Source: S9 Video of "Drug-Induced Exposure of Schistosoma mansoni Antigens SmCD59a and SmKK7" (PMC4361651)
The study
The authors grow larvae (schistosomula) of the parasitic worm Schistosoma mansoni in culture with human blood mononuclear cells, serum and a little whole blood. They treat them at different ages with the drugs praziquantel, artemether or oxamniquine, and examine worm shape, movement and antibody access to two worm antigens, SmCD59a and SmKK7.

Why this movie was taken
It belongs to the tests of lower drug doses. Schistosomula aged 14 days were given 1 µM oxamniquine; 6 days later they were incubated, by live imaging and without the fixing and permeabilizing used elsewhere, with rat antiserum against SmCD59a, a tegument protein, then with an Alexa594-labelled anti-rat IgG. Fluorescence reports bound antibody; the grey image is bright field. The first and last frames are a single grey field, the first darker; whether and how fluorescence is displayed in between is not stated. No clock or scale bar is visible in these frames; frame interval and scale are not given.

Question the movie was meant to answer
What condition are the treated larvae in, do they move, and is there antibody signal on any of them, and where?

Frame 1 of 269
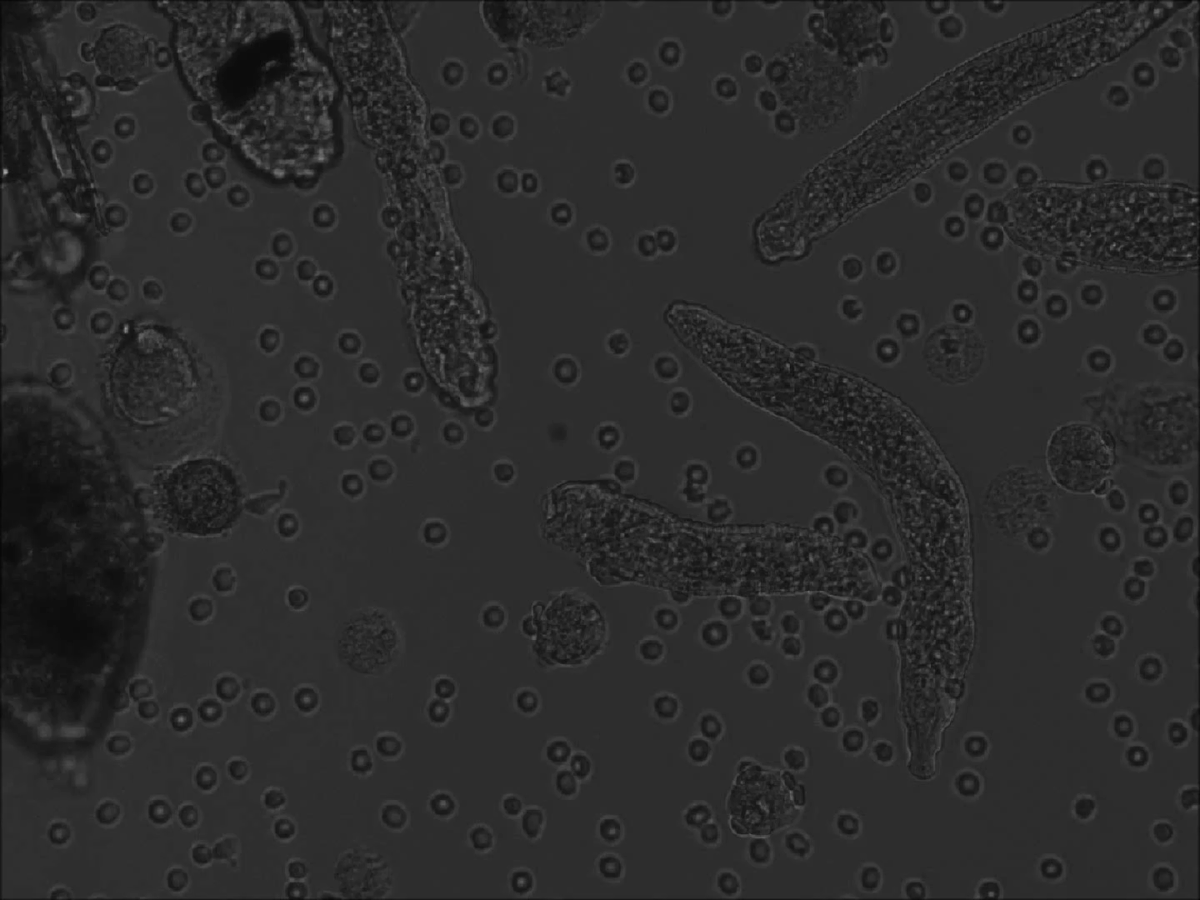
The larvae here are 20-day-old schistosomula, lying among red cells and larger, granular round cells that are probably mononuclear cells from the culture. A schistosomulum is covered by a tegument, a continuous syncytium whose double outer membrane feeds and protects the worm and, in healthy larvae, is thought to hide many antigens from antibody. Muscle beneath it drives crawling by stretching and shortening, and the gut digests ingested blood, leaving dark haem pigment. Oxamniquine is known from other work to be a prodrug that a schistosome sulfotransferase activates into a form that alkylates DNA and other macromolecules. Because the larvae are unfixed, anti-SmCD59a should mark only protein that antibody can reach, at the surface or through damage.

Six days after dosing, the larvae differ in condition. Several are slender with continuous outlines and no obvious gut pigment, so they look structurally intact and perhaps less developed. One broader larva holds a black mass, probably digested blood in its gut, and a large, dark, rounded body at the edge may be a swollen or damaged larva, though it is partly out of view. Some round cells have smaller cells attached. One frame cannot show motility, and no antibody signal can be recognised in this grey image.

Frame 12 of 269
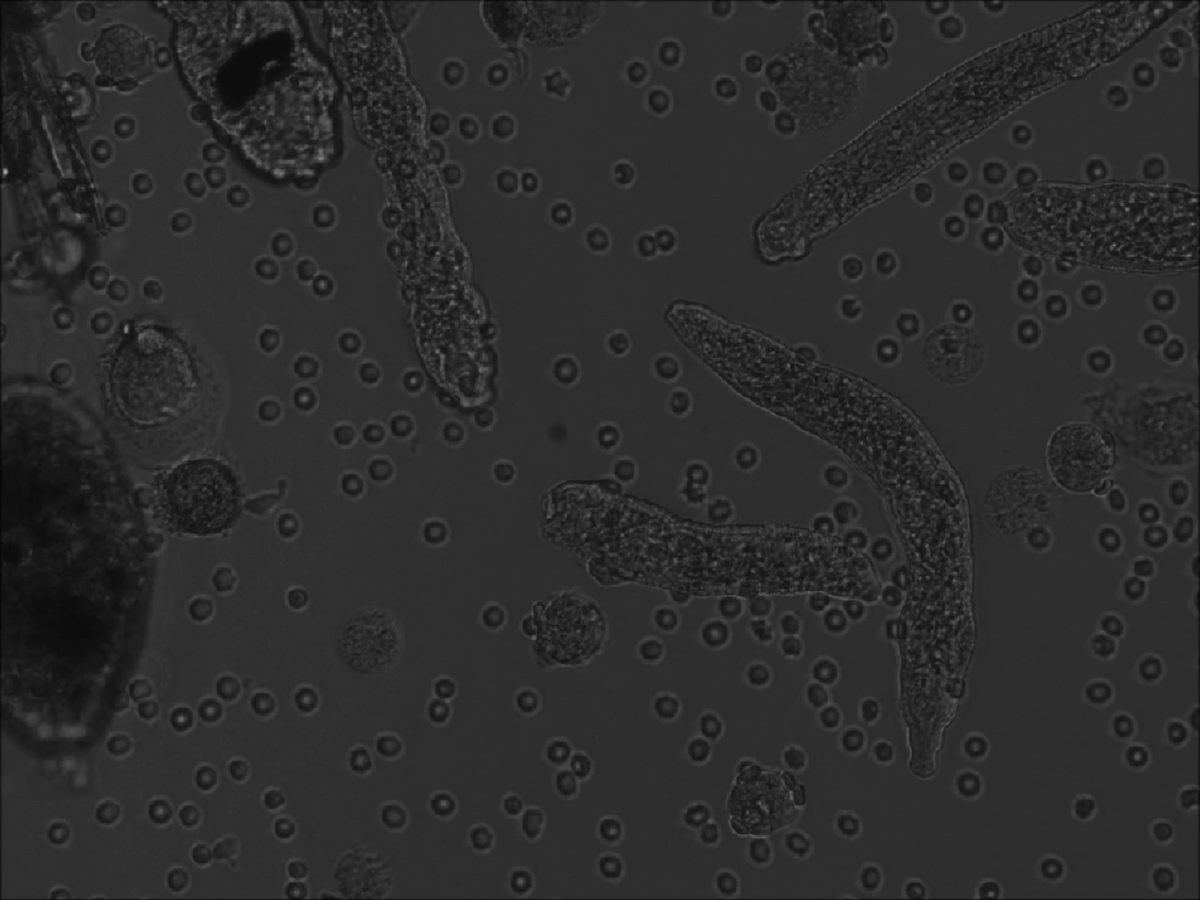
None of the schistosomula makes a recognisable movement over these frames. The long bent larva keeps the same curve and tapered ends, the shorter one beside it keeps its length and width, and the pigmented larva's black gut mass has not shifted, so neither crawling nor gut churning can be seen. The red cells touching the worms also stay in place, which argues against body-wall contractions strong enough to push or stir them.

This stillness fits muscle or energy failure after oxamniquine, but it could equally be a pause between contractions, since the interval's real length is unknown. It therefore does not show that the larvae are dead, and the slender ones still have continuous outlines. The large dark body and the round cells next to it are also essentially unchanged, with no new attachment or rupture. No anti-SmCD59a signal can be recognised in this grey view, which leaves antibody access untested so far.

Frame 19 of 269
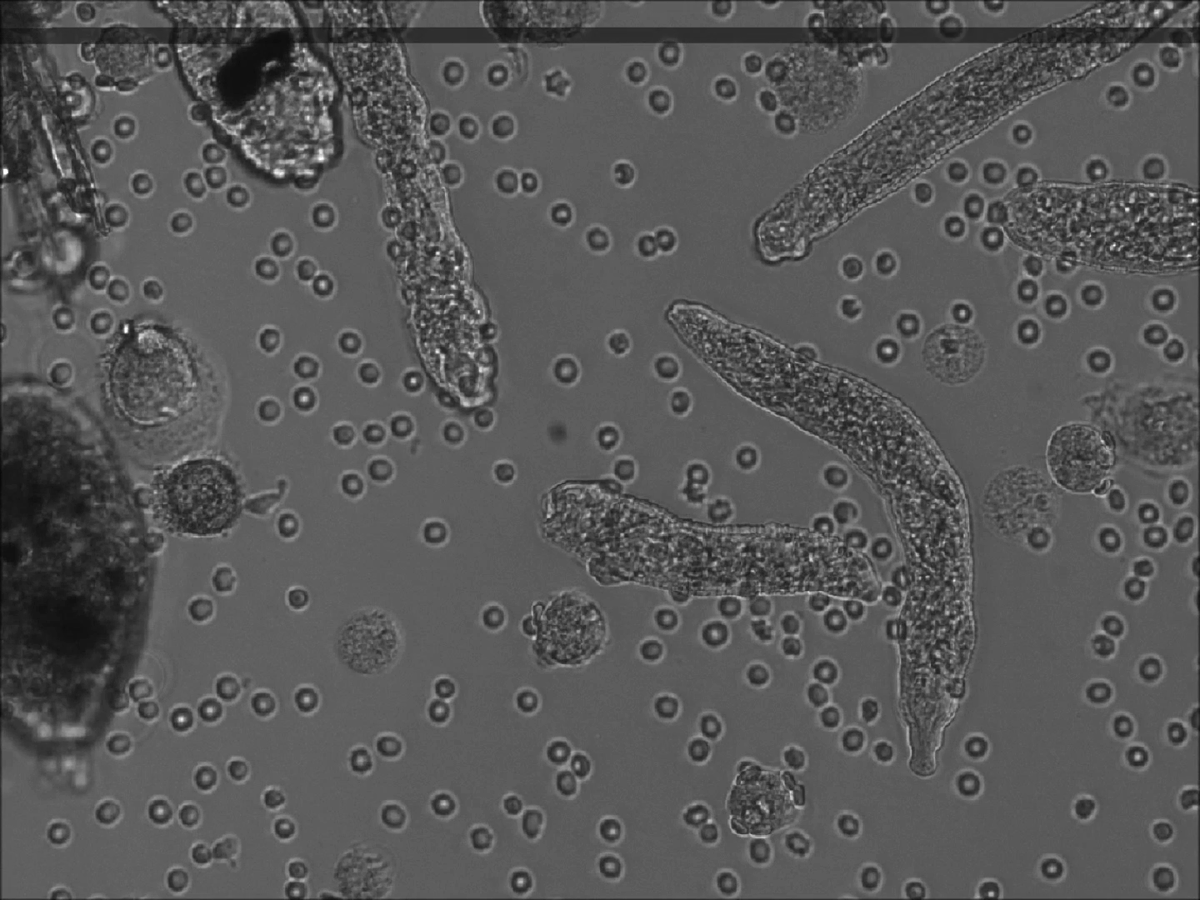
The schistosomula still make no recognisable movement. The bent larva keeps its curve, its shorter neighbour keeps its length, and the black gut mass in the pigmented larva stays put, with red cells resting against the worms as before. The whole field, cell-free medium included, brightens together, so this is a change in illumination or detector setting, not anti-SmCD59a binding.

The brighter view supports intact body walls in the slender larvae: their granular tissue stays inside continuous margins, with no obvious blebs or leakage. Gross integrity does not exclude finer tegument damage that would admit antibody. The large dark body remains swollen-looking and opaque, which fits degeneration, though its identity is still uncertain. Beside it, one round cell has a thin, flattened skirt several red-cell widths across its whole span, probably a spread macrophage; it neither advances nor retracts, so no attack on the body is visible here.

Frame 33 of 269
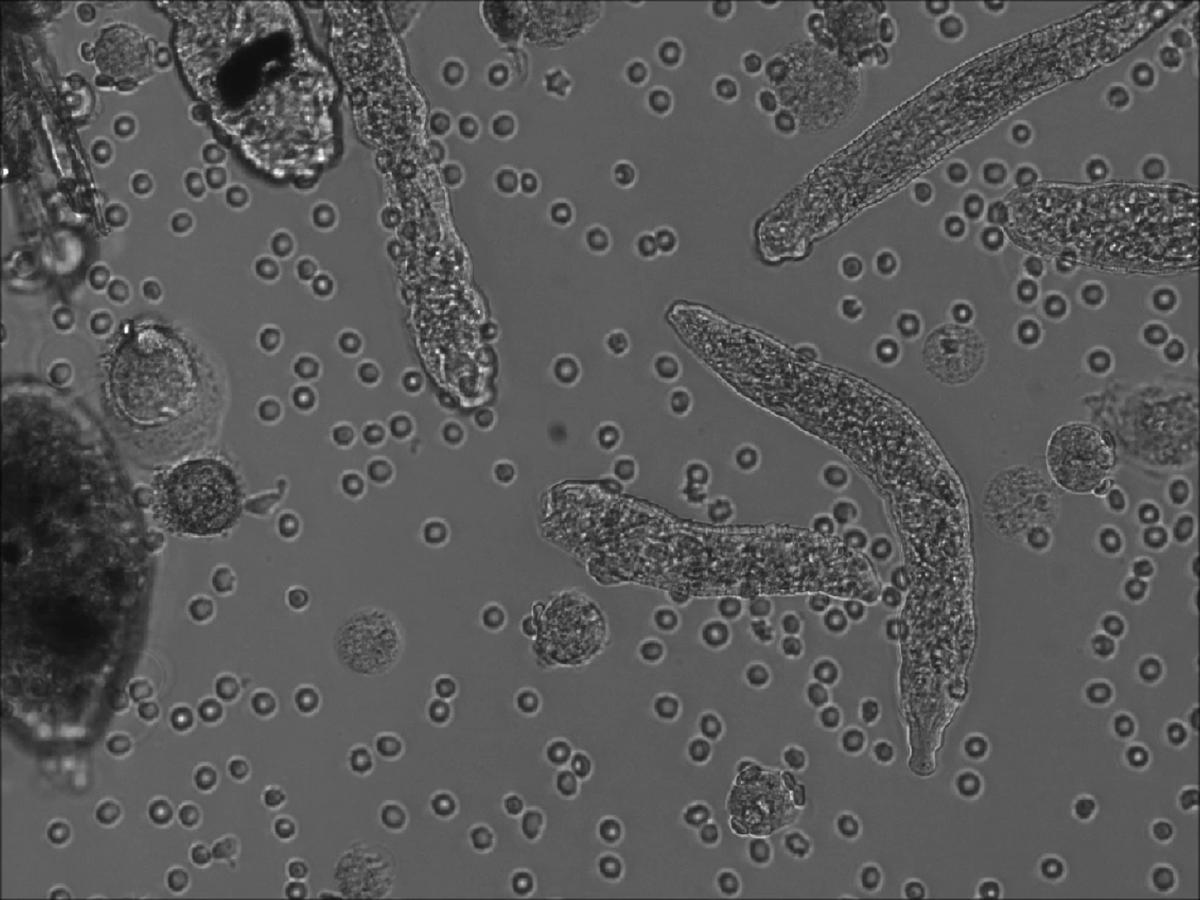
Some schistosomula are shifting slowly, although none crawls or stirs the red cells beside it. Since the opening frame the shorter larva's blunt end has crept outward, and the bent larva's free tip has moved inward along its body, each by less than a tenth of a red-cell width, while the leukocytes, the large dark body and the slender larva beside the pigmented one stay fixed. Because only parts of certain worms move, drift of the field cannot explain it. Weak muscle activity is the likely cause, but slow passive settling of a limp body could look the same over so short a distance. The pigmented larva's black gut mass has not moved, so its gut shows no churning.

The bent larva keeps its overall curve, and the slender larvae show no swelling or rupture, so low motility here is not accompanied by visible breakdown of the body wall. The probable macrophage beside the large dark body keeps its spread skirt without advancing. No anti-SmCD59a signal can be recognised, so whether antibody reaches the tegument is still unanswered.

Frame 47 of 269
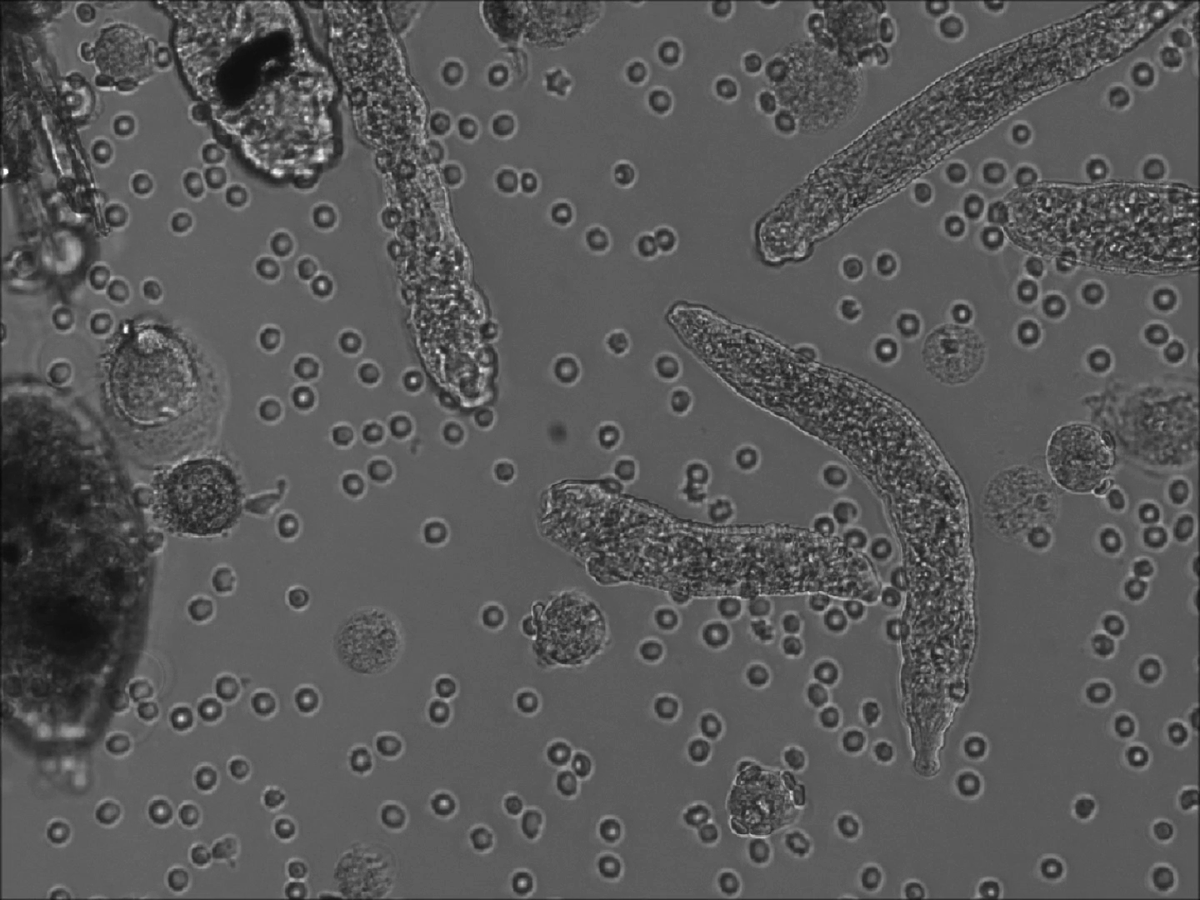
The bent schistosomulum swings its narrow end sideways, away from its shorter neighbour, by about a seventh of a red-cell width, and its opposite arm shifts more slightly. Red cells beside that end move far less, so this belongs to the worm and probably reflects weak local muscle activity rather than crawling; one small displacement alone does not exclude passive settling. The slender larva facing its free tip also creeps along its own length by a smaller amount. In the pigmented larva the black gut mass begins to shift slightly more than the nearby body margin, a possible first sign of gut or body-wall contraction.

The slender larvae keep continuous margins, so the body wall is still not visibly failing. The probable macrophage and the darker round cell beside the large opaque body keep their shape and contacts, and that body does not move, so no immune-cell attack is seen progressing. No anti-SmCD59a signal can be recognised in this grey view, which leaves antibody access unresolved.

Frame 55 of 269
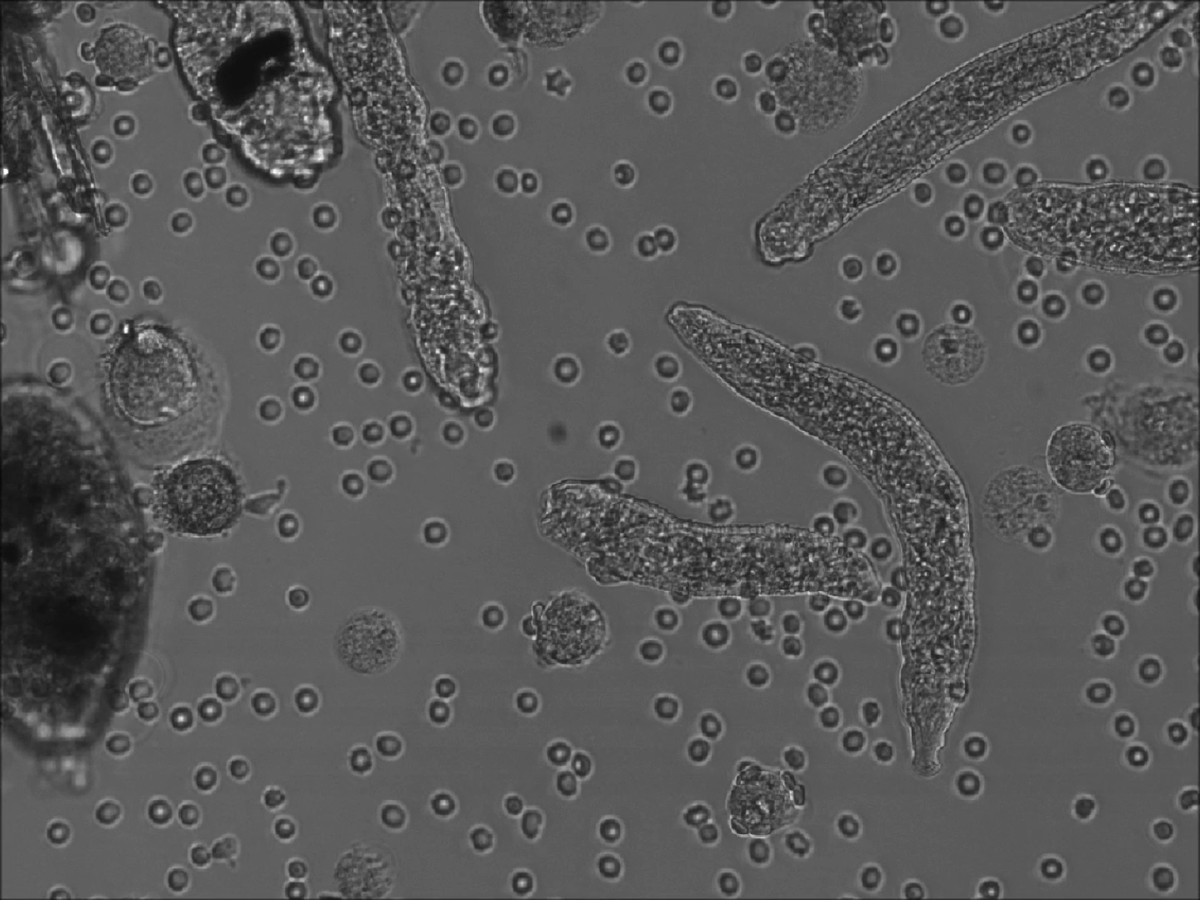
The bent schistosomulum holds its narrow end in the position to which it had swung, so the earlier offset was a real displacement and not a flicker. It neither returns nor goes further over this short stretch. The pigmented larva's gut mass shifts a little more in the same direction as before, by a small fraction of a red-cell width, and the slender larva facing the bent larva's tip creeps on very slightly. These steps are tiny, but they continue in a consistent direction in particular worms while the leukocytes stay fixed, which favours slow muscle activity over imaging noise. The shorter larva keeps its blunt end, its outline and the red cells along its flank.

The granular round cell near the shorter larva's blunt end, probably a leukocyte, keeps its attached small cells and neither approaches the worm nor spreads toward it, so no new cellular attack on the tegument is seen. No anti-SmCD59a signal can be recognised.

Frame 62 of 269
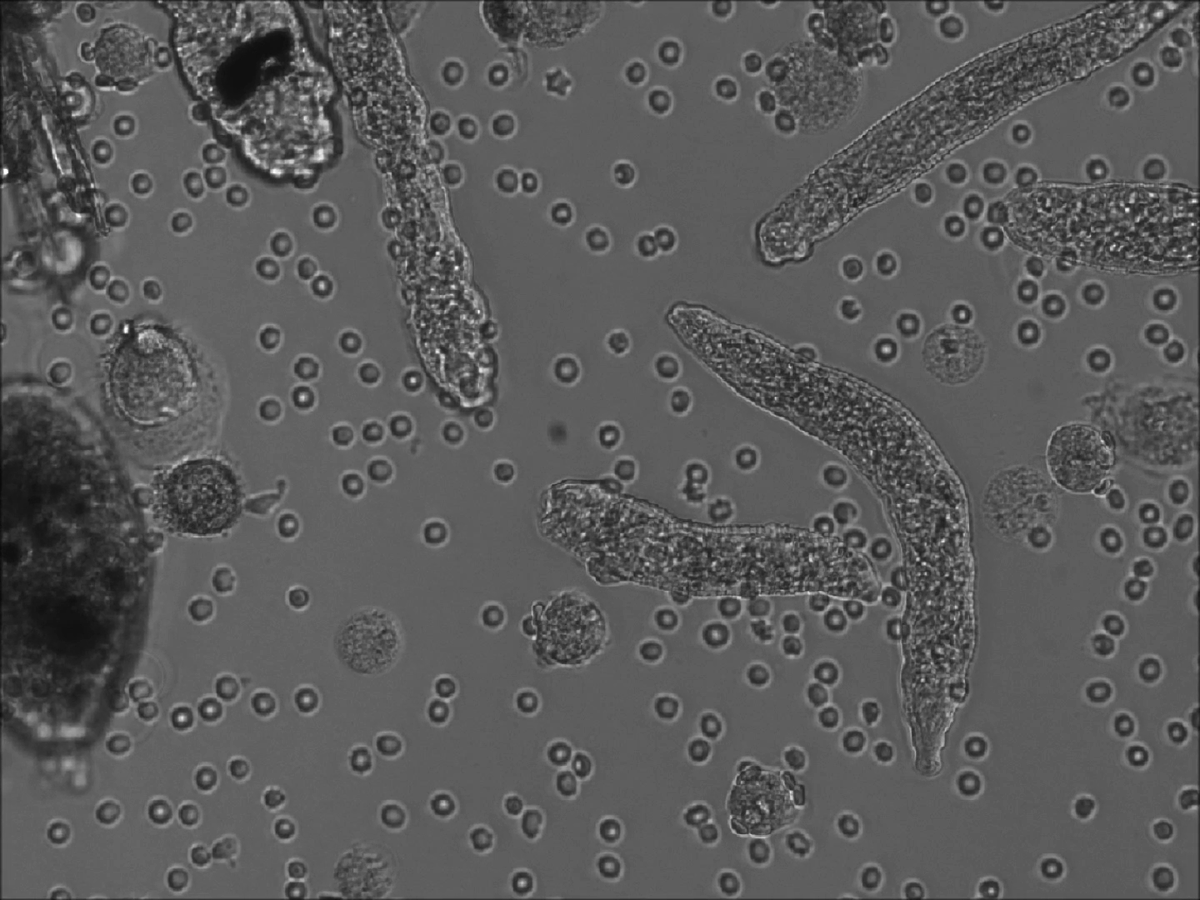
The bent schistosomulum moves its narrow end again, outward in the same direction, so it now lies almost a fifth of a red-cell width from where it was before the swing began, while nearby red cells stay close to their places. The slender larva facing its tip creeps forward and the pigmented larva's gut mass shifts on, both by far less. Repeated steps in different directions in different worms argue against field drift and against complete paralysis of all these larvae. Slow passive relaxation remains possible for any one of them, because none has made a return stroke, and none crawls.

The large dark body neither contracts nor ruptures. Along its lower flank lies a very faint, thin, rounded outline that keeps its size; this could be a membrane bleb from a degenerating larva, or the ghost of a lysed cell, so it is only weak support for damage. The probable macrophage keeps its spread skirt, and the dark round cell keeps its contact with the body and its small projection, so no engulfment is progressing. No anti-SmCD59a signal can be recognised.

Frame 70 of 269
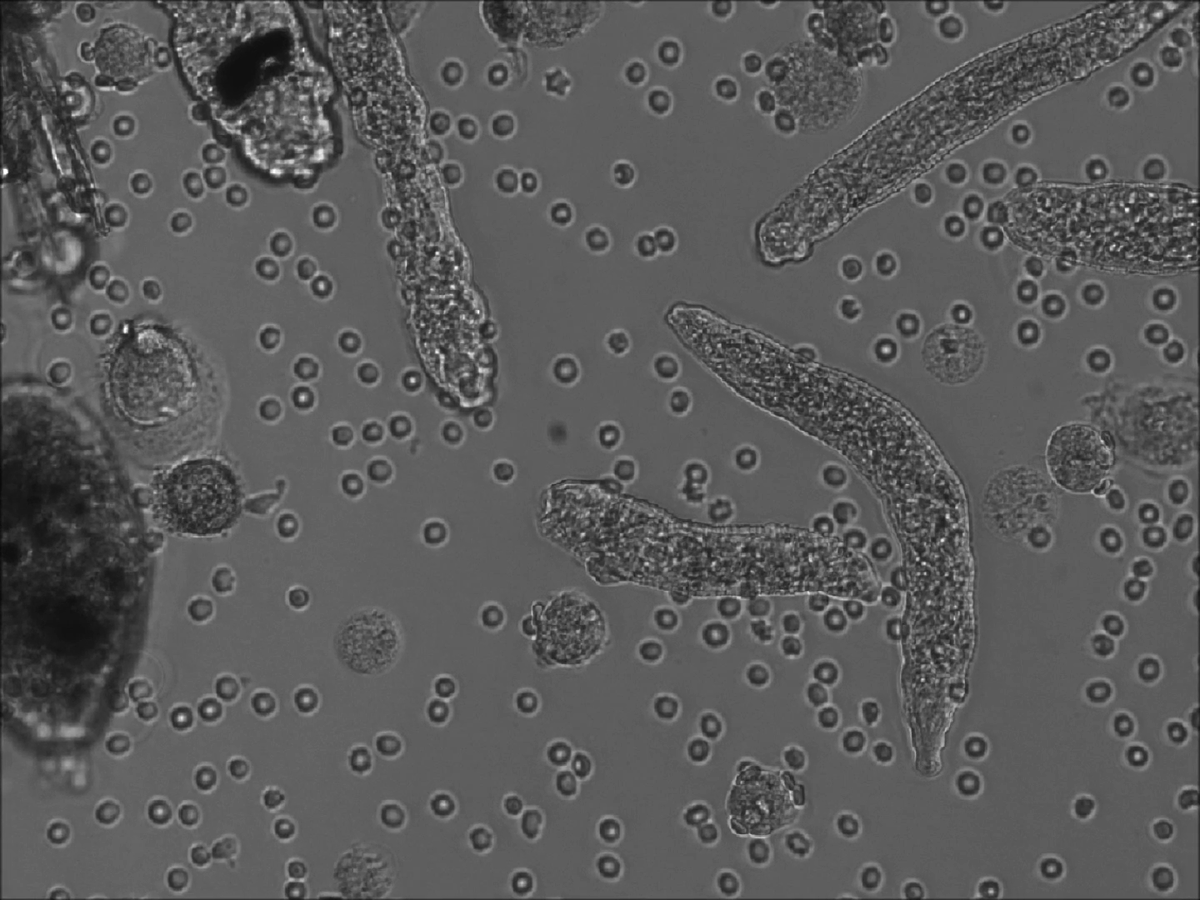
The bent schistosomulum's narrow end continues its slow outward swing, now about a fifth of a red-cell width in all. The slender larva facing its free tip creeps further along its own axis, and the pigmented larva's gut mass shifts again, clearly more than the body margin near it, so its contents are moving within the worm. The larvae are therefore sluggish rather than motionless. The shorter larva and the large dark body show little or no change.

Along the inner side of its bend, the bent larva has a narrow clear band between its outline and the granular tissue. This is probably the tegument and muscle layer seen edge-on, although slight lifting of the surface could look similar. The band does not widen, so no progressive detachment is seen.

The round cells nearby keep their shape and position. Some are much paler than their sharply outlined neighbours, perhaps because they are dying and have lost content, or simply because they lie flatter or out of focus. No anti-SmCD59a signal can be recognised.

